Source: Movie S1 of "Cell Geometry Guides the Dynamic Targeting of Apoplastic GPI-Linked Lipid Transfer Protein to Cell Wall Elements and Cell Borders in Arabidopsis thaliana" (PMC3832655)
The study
The authors image LTPG, a GPI-linked lipid transfer protein, fused to citrine YFP and driven by its own promoter in a complemented ltpg-1 mutant. They use confocal microscopy to ask where the protein lies in epidermal cells of different shapes and ages, and how physical contact bears on this.

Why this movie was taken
The outer face of an epidermal cell normally touches no other cell, so the authors created artificial contact. Water between slide and coverslip was slowly wicked out during imaging, drawing the glass down onto the specimen, which stayed submerged. The movie shows cotyledon petiole epidermal cells in one greyscale panel; brightness is taken to be YFP-LTPG. Five frames, about 1 min apart, are labelled 0 to 4 min; contact starts and is gradually increased over the series. No scale bar is printed. The text does not say whether each frame is a single plane or a projection. The field appears shifted between frames.

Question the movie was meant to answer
Does YFP-LTPG fluorescence in epidermal cells change as a coverslip is brought into contact with them, and if so, where and how fast?

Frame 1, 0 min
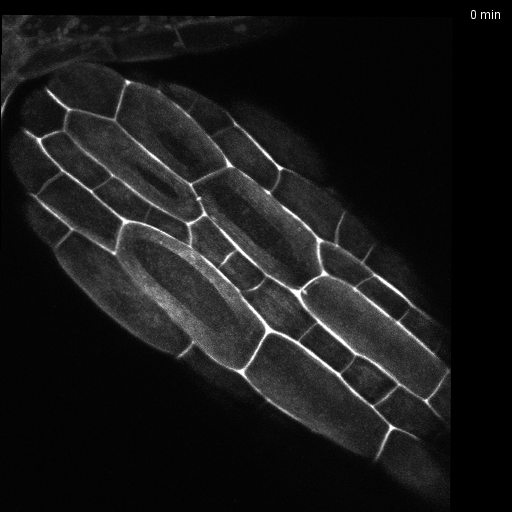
The petiole epidermis is a single layer of turgid cells, glued along their side walls, with outer faces that normally meet only cuticle and the surrounding medium. LTPG is held by a GPI lipid anchor on the outer leaflet of the plasma membrane, facing the wall. Other work links it to export of wax lipids to the cuticle, so one might expect it to be abundant at the outer face.

Instead, at this starting point YFP-LTPG is strongest where cells touch each other. It outlines the long side walls, peaks at many three-way junctions, and leaves the outer faces with a weak, diffuse signal. Part of this contrast is geometric, because a side wall seen edge-on stacks two neighbouring membranes. Contacts also differ: many thin cross walls within the files of small cells are dimmer than the long walls flanking large cells, possibly because they are younger.

Several large cells have a darker elongated centre within a brighter band. This may be the optical section cutting through a domed cell, though uneven protein across the face, or early glass contact, cannot be excluded.

The descending coverslip will test whether touch alone, without a neighbouring cell, changes LTPG at the outer face.

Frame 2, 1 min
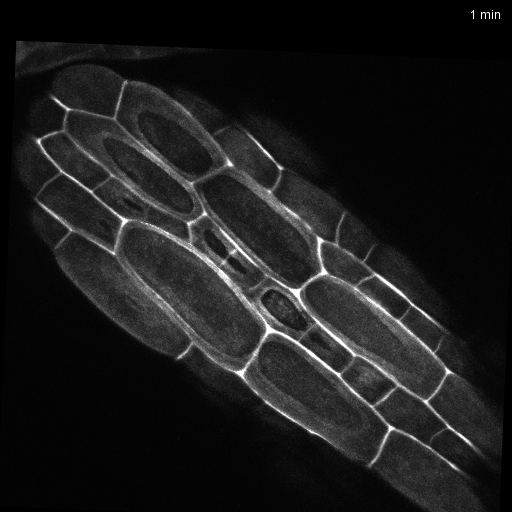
Within a minute, sharply bounded patches poorer in YFP-LTPG than their surroundings open on the outer faces, most likely where the descending glass presses turgid, domed cells flat. In several large cells the dark centres widen into ovals rather than darken: their middles stay about as bright as before. New ovals appear in two large cells toward one end of the field and in several small cells between them; in one small cell the signal there falls by nearly half. Many flank cells remain uniformly dim. Large cells first, then smaller, presumably lower-lying cells, is the order expected of glass settling on a curved epidermis, so the initial dark centres may be early contact. A deeper optical section through the domes could produce similar ovals.

A brighter band surrounds many patches, narrowing against the side walls as the patch spreads. Contact may push LTPG sideways along the membrane or wall, since one minute is short for synthesis. However, other plant membrane proteins that project into the wall often diffuse slowly (PMC3865442), so free diffusion alone may not suffice, and the bands do not prove displacement. Side walls stay bright, so the change is local.

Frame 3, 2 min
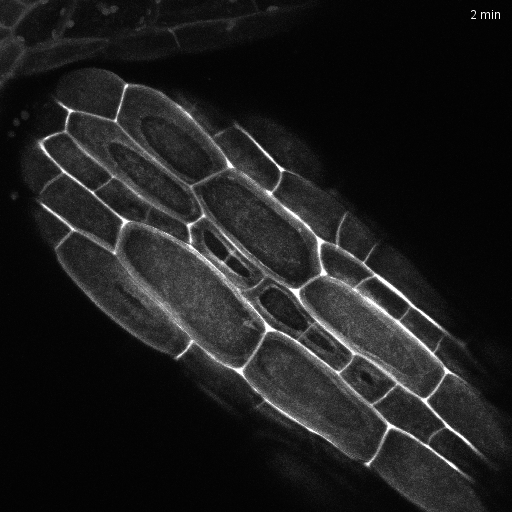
The small cells between the large files carry the clearest spread of YFP-LTPG-poor patches. The paired ovals on either side of one shared cross wall, already present a minute ago, persist, and one of them lengthens, as if the pair forms one dome, perhaps after a recent division. The oval cell beyond them loses about a third of the signal within its patch. The next cell's dark centre gains a bright rim, and a small dark hole opens in the one after it. The rims lie inside the side walls, consistent with LTPG gathering at the margin of a pressed face, though part could be membrane curving away from the glass.

The large central cells do the opposite: all six measured faces brighten, by about 15 to 40%, several patches lose contrast, and the ovals in the two large cells at one end stop widening. This is not simple progressive clearance. LTPG may partly return or contact may vary, but a focus change is equally plausible, since other tissue has come into view.

On one flank a large cell shows a clearer dark slit, perhaps the first contact there, while faint slits in two small flank cells fade.

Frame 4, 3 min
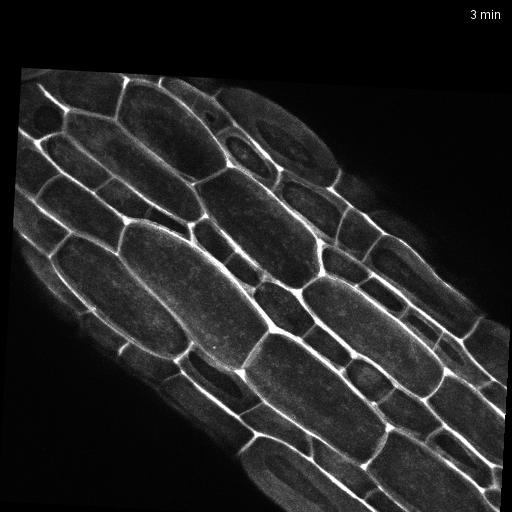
Much more of the petiole's flank enters the imaged plane in one step: its visible width grows by about a quarter, against a few percent in earlier intervals. The glass is probably pressing the organ flatter, though a deeper section of a curved petiole would also reach further out. Several newly visible flank cells carry the pattern central cells showed earlier: a YFP-LTPG-poor oval or slit inside a brighter margin. The repeat in cells of different size and position favours contact over cell type or age, without excluding a change of depth.

In the central cells the large faces dim again, by about 15 to 40%, undoing the brightening of the previous minute. Most sharply bounded inner bands have gone: the small paired cells and their neighbours have fairly even, dim faces reaching their side walls, while many long walls and junctions look thicker. Probably the flattened area has reached the cell borders and LTPG lies there, though focus or more upright walls could add to this. The two large cells at one end differ, keeping a blurred dark centre that shades gradually outward.

Two small cells have brighter centres, from residual protein or uneven pressure.

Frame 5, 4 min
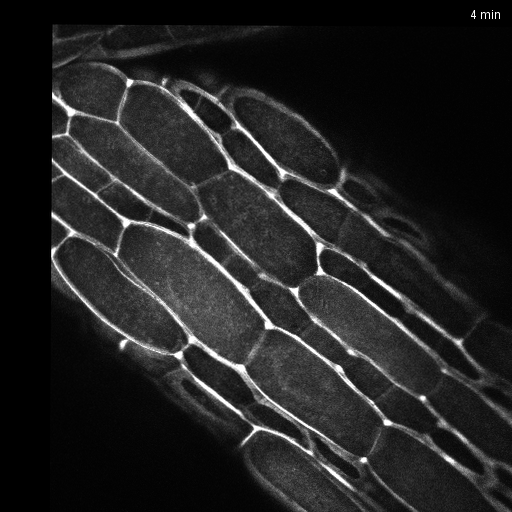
Flank cells now take on the even look of the central cells. On one flank, the large cell that held a dark oval inside a broad bright zone has an even face out to a bright margin; on the opposite flank, a dark slit has widened to fill its cell. Cells still further out show new dark ovals inside bright rims, and the two small cells with brighter centres have lost them. This sequence fits contact spreading to each cell's border.

The faces are not emptied, however. Most large central faces brighten, several to their highest level of the series, and the even flank face brightens too. YFP-LTPG in large cells is therefore low only relative to the borders, or more of each flattened face now lies in the optical slice. Many cross walls fade, some by half, while long walls and rounded junctions stay bright and some long walls resolve into two lines, possibly each neighbour's own contact margin.

A deeper section explains this poorly: it should cut into dark vacuole and still cross the end walls. Flattening with lateral redistribution fits better, but focus is not recorded. Reversibility is untested, because the glass is never lifted.

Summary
LTPG is held by its lipid anchor on the outer leaflet of the plasma membrane. In turgid petiole epidermis, its distribution appears to depend on whether the membrane faces a neighbour, water or a pressed surface. At 0 min, YFP-LTPG outlines side walls and three-way junctions, with weaker outer faces and dark centres in several large cells, perhaps from early contact. At 1 min, LTPG-poor ovals with brighter margins widen in large cells and appear in small cells between them. At 2 min, small-cell ovals persist or spread while the large faces brighten. At 3 min, the petiole's visible width jumps by about a quarter, central patches seem to have reached the cell borders, and flank cells repeat the oval-and-rim pattern. By 4 min, many flank faces are even, new ovals appear further out, and signal concentrates along long walls and junctions, yet most large faces are brighter than at the start. The simplest model is that glass flattens each dome and LTPG moves to the edge of contact. Lateral movement is inferred, and loss of protein is not excluded.

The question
Yes, but this movie answers it only partly. YFP-LTPG becomes weaker over outer-face patches relative to the patch margin, then to the cell borders. Patches form or enlarge within one frame interval, about a minute, as 0 to 1 min shows best. Small central cells show it at 1–3 min, flank cells at 3–4 min. An absolute fall is clear only in some small cells, by about a third to a half in one minute. Large faces rise and fall without a steady trend, and most end above their starting level. The outward order alone is weak support for contact, because a deeper section through a curved petiole would give similar ovals and order. The brighter faces and faded cross walls at 4 min argue against a deeper section then. Without depth images, a membrane control, or a record of contact, redistribution is likely but not proven.

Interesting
1. From 3 to 4 min, many cross walls fade, some by half, while long walls stay bright, some as two lines. Contact may load walls unequally, cross walls may sit lower than the imaged surface, or LTPG may favour older walls; the two lines may be each neighbour's own membrane. Confidence: high for the fading, low for the cause. Test: z-stacks with a membrane dye, dated cross walls, and mosaics labelling one neighbour.

2. Large central faces brighten at 2 min, dim at 3 min and mostly brighten again at 4 min, even as their dark ovals disappear. Pressure or focus may vary, or a flattened face may lie more fully in the optical slice. Confidence: high for the pattern, low for the cause. Test: repeat with z-stacks, a membrane reference and recorded glass height, and bleach patches to measure LTPG mobility.

3. At 1–2 min, two small neighbours show paired ovals beside their shared cross wall. They may be recent sisters forming one dome, making the edge of contact follow dome shape. Confidence: moderate for the pattern, low for ancestry. Test: lineage imaging, then controlled indentation with surface-height measurement.

